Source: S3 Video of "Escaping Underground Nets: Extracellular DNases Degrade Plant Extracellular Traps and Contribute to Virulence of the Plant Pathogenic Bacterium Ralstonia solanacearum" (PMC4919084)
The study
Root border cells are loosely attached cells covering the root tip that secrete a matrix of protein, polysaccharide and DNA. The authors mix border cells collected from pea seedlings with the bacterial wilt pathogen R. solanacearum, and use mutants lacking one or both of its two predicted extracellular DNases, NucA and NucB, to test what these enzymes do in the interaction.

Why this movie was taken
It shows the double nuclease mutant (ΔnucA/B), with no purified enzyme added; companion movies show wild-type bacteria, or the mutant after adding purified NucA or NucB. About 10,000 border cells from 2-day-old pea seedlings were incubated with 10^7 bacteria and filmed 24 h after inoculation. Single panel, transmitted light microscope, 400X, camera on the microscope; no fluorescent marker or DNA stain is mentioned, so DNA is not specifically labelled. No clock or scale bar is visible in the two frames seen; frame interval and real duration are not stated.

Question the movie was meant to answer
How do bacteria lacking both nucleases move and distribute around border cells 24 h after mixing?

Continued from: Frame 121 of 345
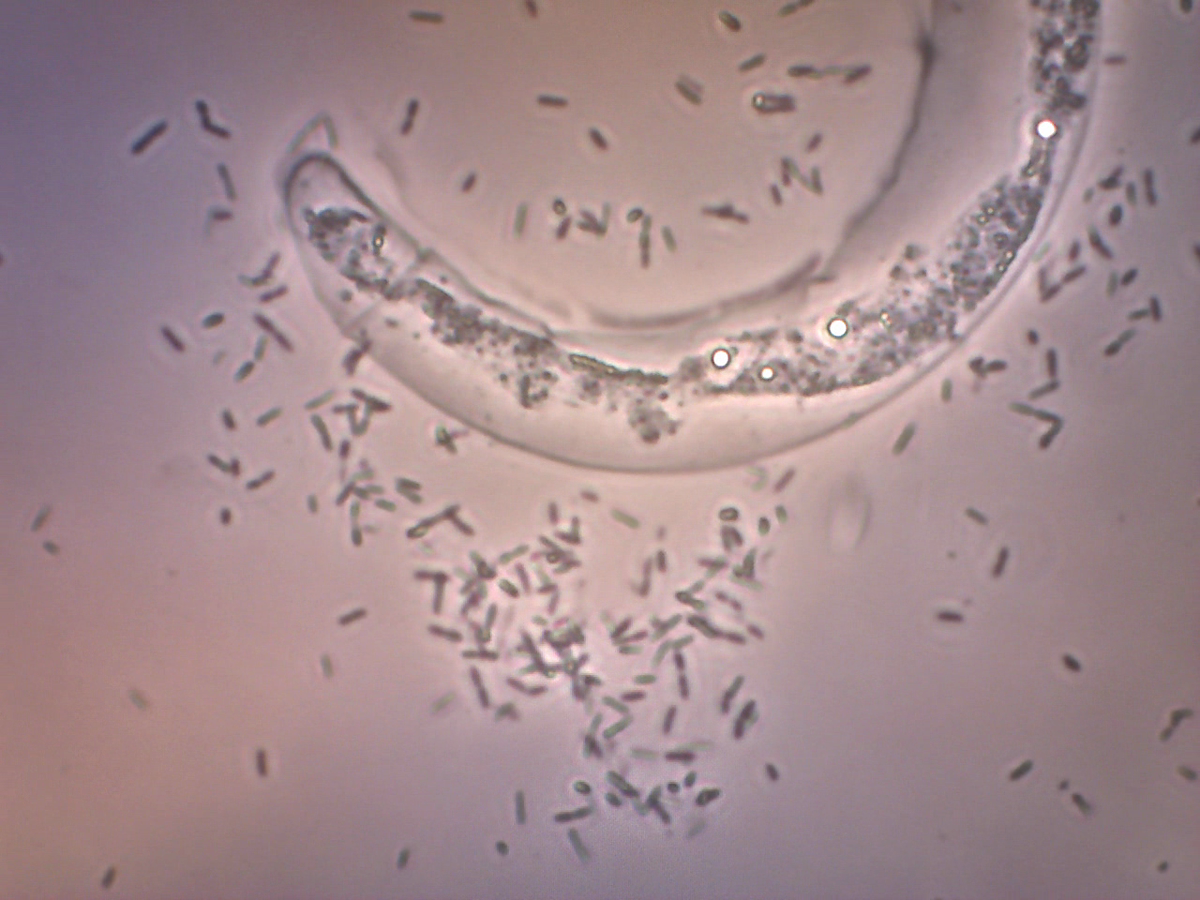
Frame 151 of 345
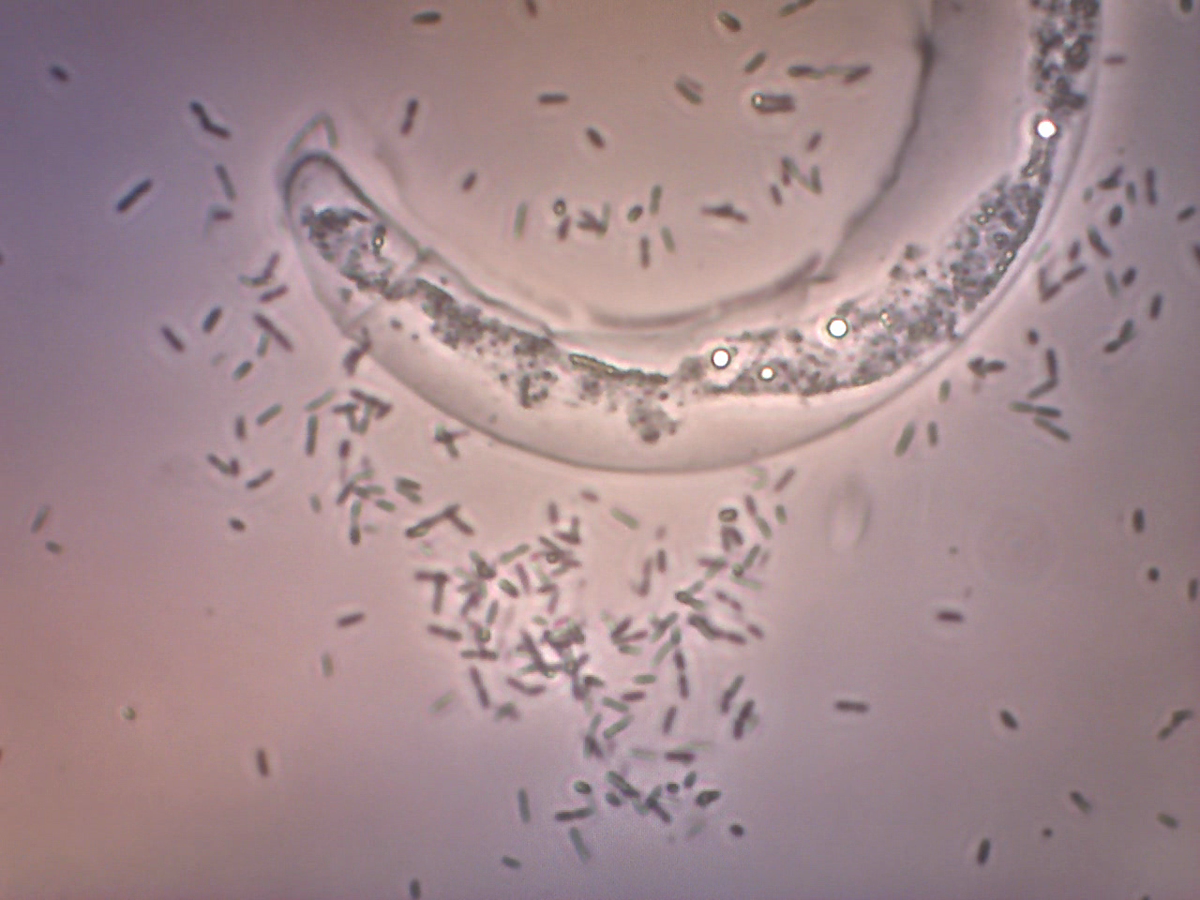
The border cell's crowd still holds most of its mutants, but contact alone doesn't capture a free bacterium, and some members move within it. Beyond the crowd, a drifting rod passes across the fixed rod in its path, the two overlap, and it continues for several body lengths while the fixed rod keeps its place. They either met without adhering or lay at different depths. Neighbouring drifters move the same general way, which fits flow.

Along the crowd's margin facing the outer flank, a rod creeps more than a body length toward the border cell's wall, passing between neighbours that stay put, so this edge is loose. The rod heading toward the wall from open medium slows and ends beside another rod there, so it may be entering slower fluid or matrix, though it has not clearly attached.

The hinged rod on the outer flank opens from its V, swings to nearly parallel with its neighbour, then only tilts slightly, still confined. Inside the curve, one rod of a touching pair slides free and moves about its own length toward the open side, so attachment in that pocket can be loose. The border cell's granular mass stays still.

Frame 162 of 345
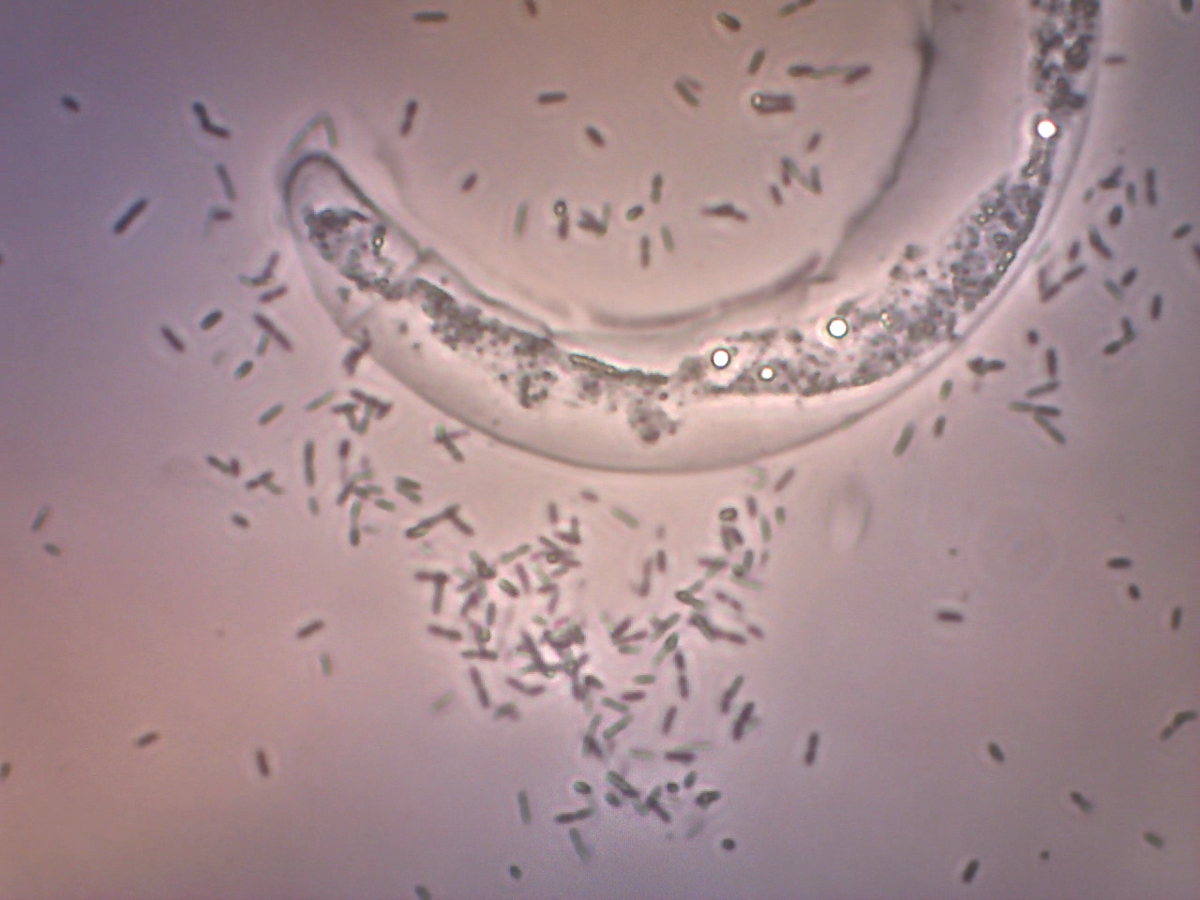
The free mutants now separate two motions: they drift together but turn independently. In the open medium off the outer flank, several rods move a fraction of a body length to about two body lengths in a similar outward direction, which fits weak flow. One of them repeatedly swings between nearly level and steep as it goes, and another turns from upright to flat, as expected from Brownian rotation. Fixed rods among the drifters again suggest glass adhesion.

The lone rod at the crowd's outer edge that had swung almost in place since early on now moves off by over a body length. Its apparent leash was therefore weak, had let go, or never existed. Near the wall, a small rod, apparently the one that had slowed there, rocks back and forth yet stays beside its neighbour, which suggests loose confinement by matrix or glass.

At the crowd's edge near the rounded tip, a loose rod drifts from one held rod to another further along, so contact rearranges there without lasting attachment. Most of the crowd keeps its neighbours, consistent with a matrix, perhaps including uncut DNA, and the border cell's granular mass stays still.

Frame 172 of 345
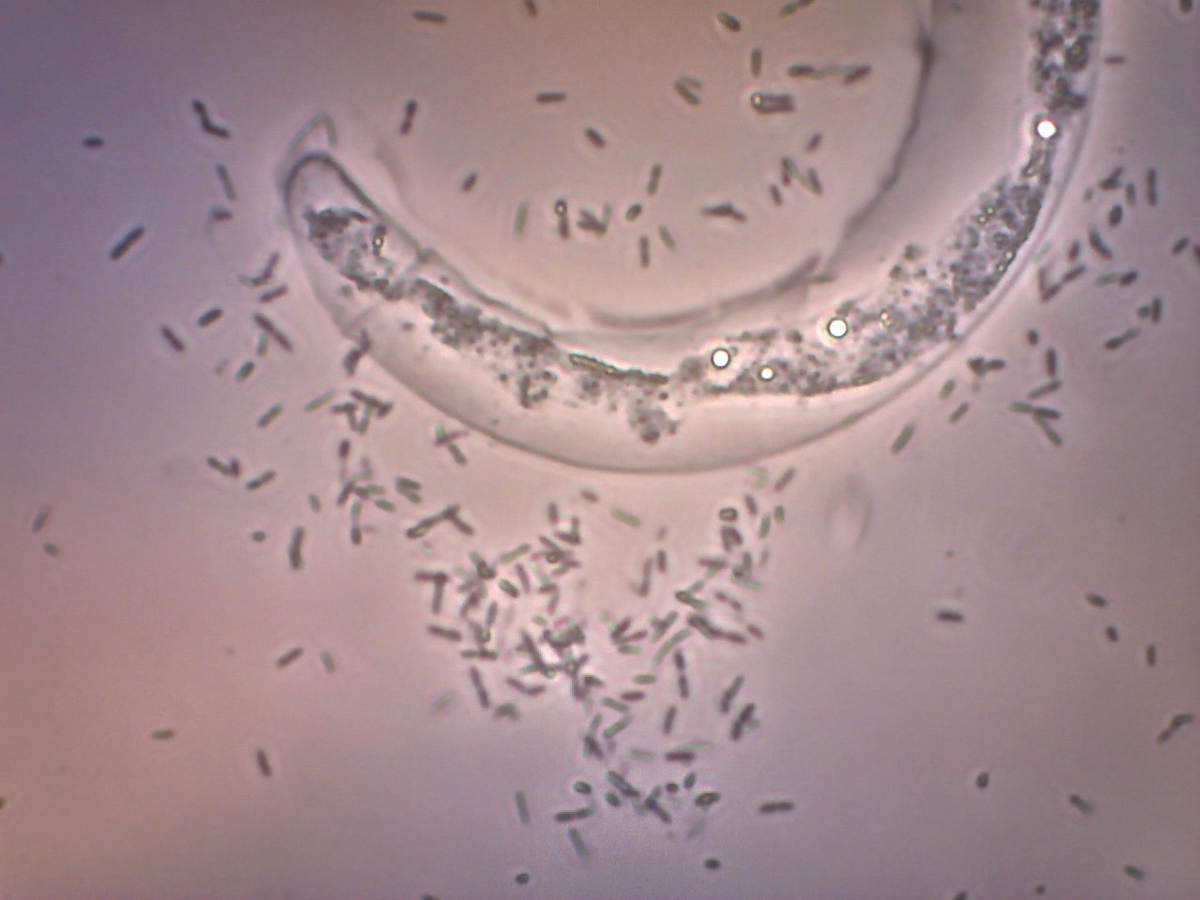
The border cell's crowd exchanges bacteria at its edge while its core holds. Near the rounded tip, the rod that had come up against another soon slides off it and overlaps a longer upright rod, so that contact was brief encounter rather than capture. The longer rod, which had lain along this flank since the start, then moves out by about two body lengths, leaving a small neighbour in place. It may have the visiting rod alongside, since the two can't be told apart once they overlap.

A rod that had stayed with the crowd is thus leaving without either nuclease, so the mutants at the edge are loosely attached or merely resting there. The lone rod that had swung in place at the outer edge also keeps moving out. Both go broadly with the drifters on that side, so weak flow could carry them without swimming. Across the open medium beyond the opposite flank, lone rods shift on nearly parallel paths past fixed ones, again favouring flow.

The rocking rod near the wall now shifts slightly away from its neighbour, weakening my case for its confinement. The crowd's interior keeps its arrangement, as a matrix with uncut DNA would allow, though glass adhesion would too. The border cell's granular mass stays still.

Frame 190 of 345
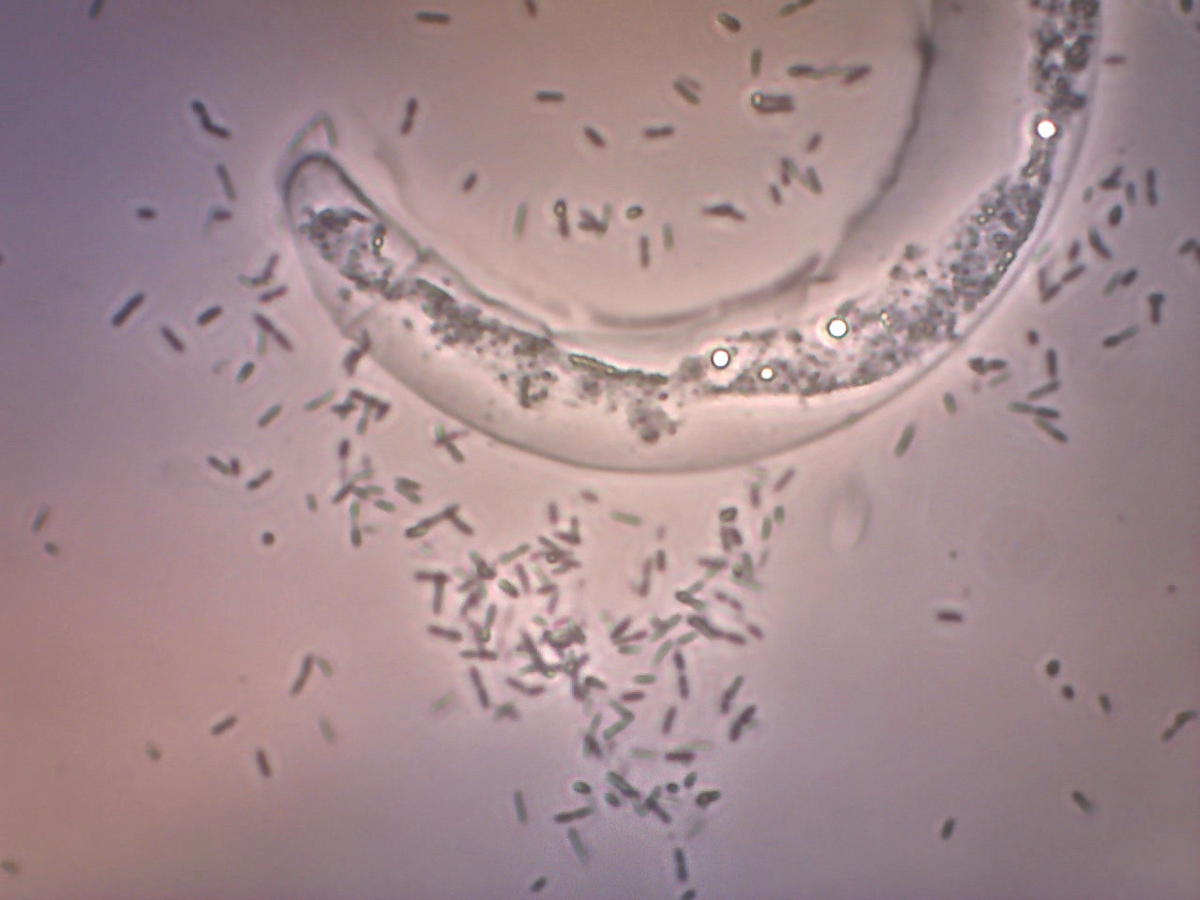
Two mutants leave the border cell's crowd near its rounded tip together and separate on the way, which supports the earlier guess that the departing rod carried the visitor alongside. They first open into a Y, then the shorter rod moves ahead, passes right beside a fixed rod without sticking and continues on. The longer one follows and now overlaps or touches that same rod. So escape at the edge doesn't need either nuclease, and a brief encounter doesn't ensure adhesion. The small neighbour they left tips from end-on to tilted and back while creeping less than a body length, so any anchor is loose.

Weak flow probably carries the departing rods. Off the opposite flank, three drifters shift together and nearly keep their spacing, which independent swimming wouldn't readily produce, while rods near them stay fixed. Another rod glides in from open medium to just below the crowd's far tip. The rod that had rocked near the wall comes away and moves over a body length along it, into the outer flank.

Inside the curve, the rod that had come free moves over a body length farther toward the open side and turns, so that pocket isn't wholly fixed. The crowd's core still holds, perhaps in uncut DNA or other adhesive, and the border cell's granular mass stays still.

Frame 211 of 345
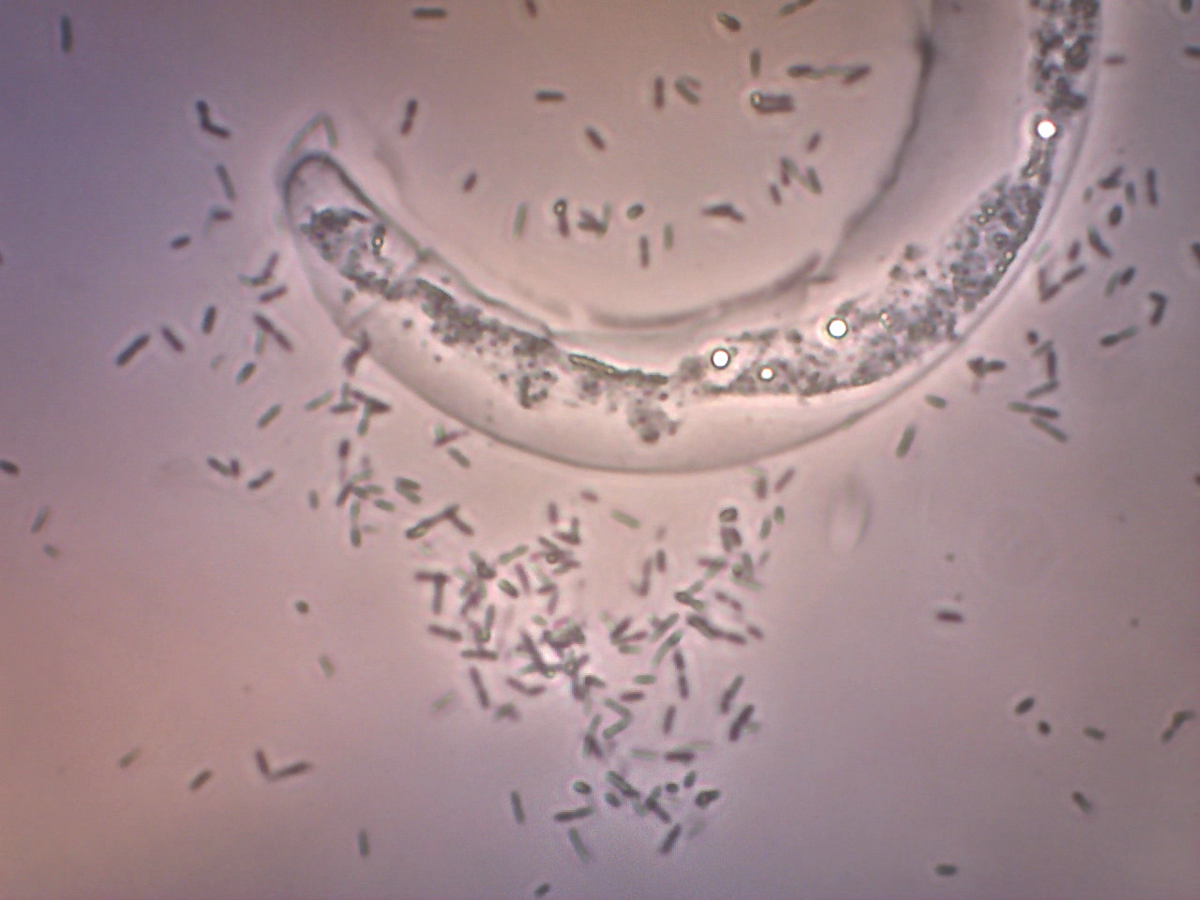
The longer of the two departing mutants breaks contact with the first fixed rod and, two to three body lengths farther on, touches a second with its end. It then swings from upright to nearly level, opening a V, as if briefly pivoting on the contact. Neither encounter near the border cell has yet proved lasting, so whether this one holds is open. The shorter companion continues outward past them on a diverging path.

The small neighbour they left now leaves too, drifting about two body lengths outward while alternating between round and short-rod shapes. It was not held, and at least some "round" cells are tumbling rods. At the crowd's far tip, the newcomer settles end-on against the lowest rods and swings there, perhaps caught. In the cluster by the wall, a rod, probably the one that had worked its way in, pokes out on the wall side.

Off the opposite flank, two of three drifters keep their spacing while the third lags, so the flow is not perfectly uniform; the rod that left the wall creeps on between held rods there. Inside the curve, the wandering rod moves another body length toward the open side, so it is free. The crowd's core stays in place, consistent with uncut DNA or another adhesive, and the border cell's granular mass remains still.

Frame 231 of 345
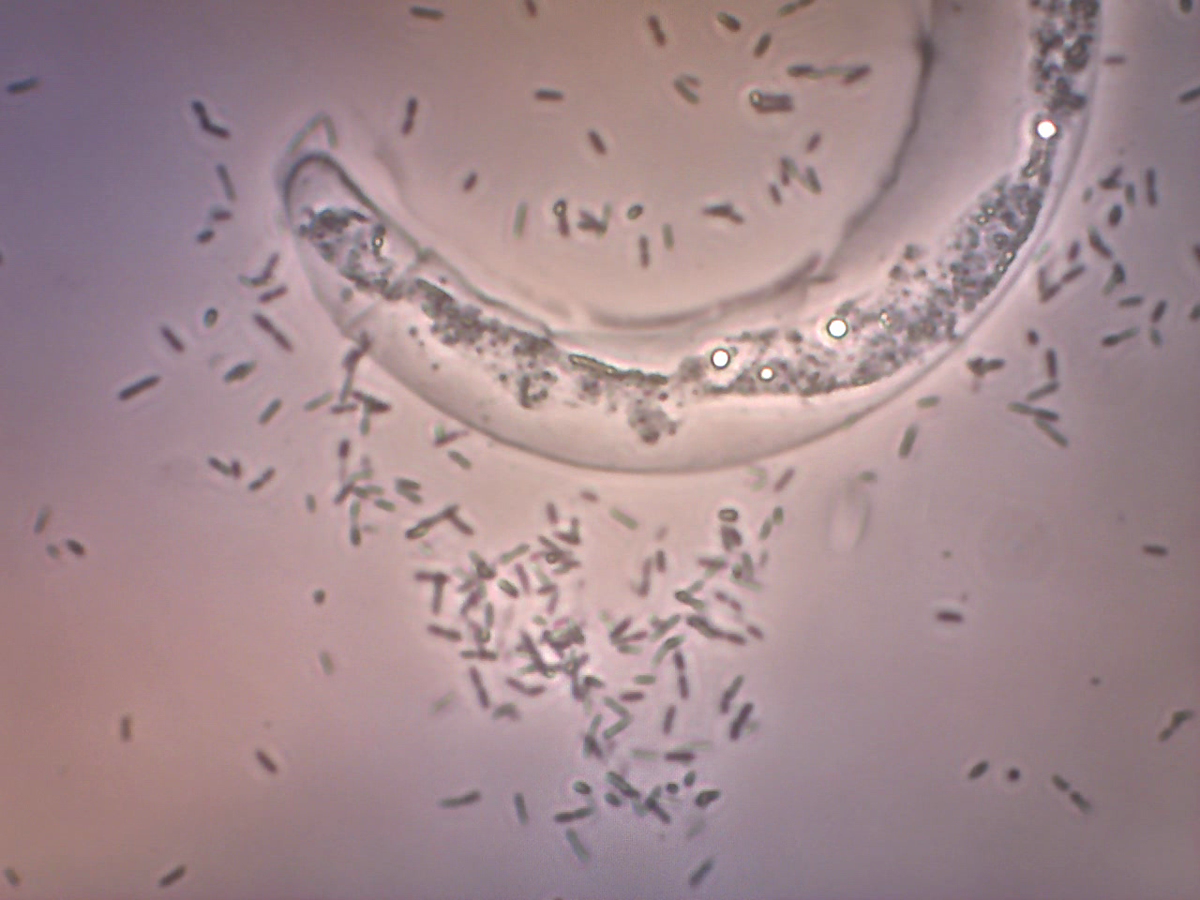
Rods that had stayed with the border cell's crowd now leave from its margins, while contact again fails to capture free ones. On the rounded-tip flank, a rod that had swung from the side of a larger one since the start comes off, moves about a body length and ends overlapping a small neighbour. At the inner corner of the crowd, the rod that had crept along the margin slips out and glides about three body lengths along the wall into open medium. Neither release needed NucA or NucB.

The longer departing mutant swings off the second fixed rod within a few frames and glides about five body lengths alongside the crowd toward its far tip. At that tip, the newcomer that had rested end-on against the crowd lets go after some 25 frames and moves just over one body length out, a visit rather than a departure.

Off the opposite flank, three rods drift together about two body lengths, again favouring flow, though directions differ on the two sides. In the cluster by the wall, one rod advances until it bridges to a rod on the wall itself, so some mutants move inward and stay. Inside the curve, the wandering rod shifts about two body lengths toward the open side. The crowd's core holds, perhaps in uncut DNA or another adhesive; in the border cell's clear space specks jiggle, while its granular mass remains still.

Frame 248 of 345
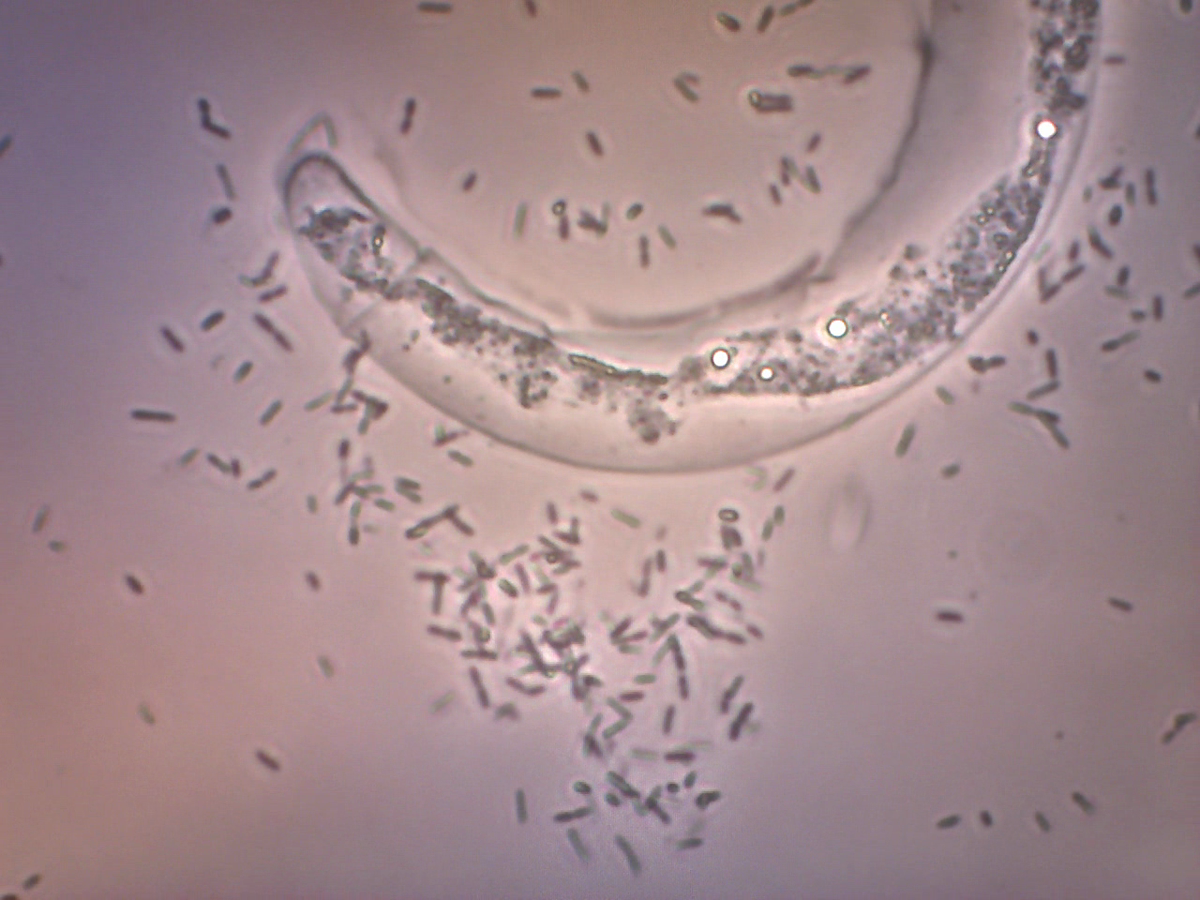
Another close pass fails to stop the longer mutant. It glides up to the upright rod short of the crowd's far tip, crosses it at right angles, slides past and goes on to lie just below the tip, leaving that rod in place. On the tip's far side, the visitor that had just let go drifts back to within about half a body length of the crowd, so drift can carry a free bacterium back as well as away. On the rounded-tip flank, the rod that had come off the larger one slides clear of the small neighbour it overlapped and drifts about three body lengths to a fixed V-shaped pair. It had been held since the start, so this completes a real release. Whether it stays at the pair is open.

Weak flow still explains most travel. Beyond the opposite flank, three rods drift together, one leaving a neighbour that stays fixed. The two sides' paths now lean toward each other, so the flow is not uniform. Between them, a small rod keeps turning with little net movement, as Brownian rotation or a loose tether would allow. Inside the curve, the wandering rod leaves the field and another enters from the open side. The crowd's core holds, by uncut DNA or another adhesive, and the border cell's granular mass remains still.

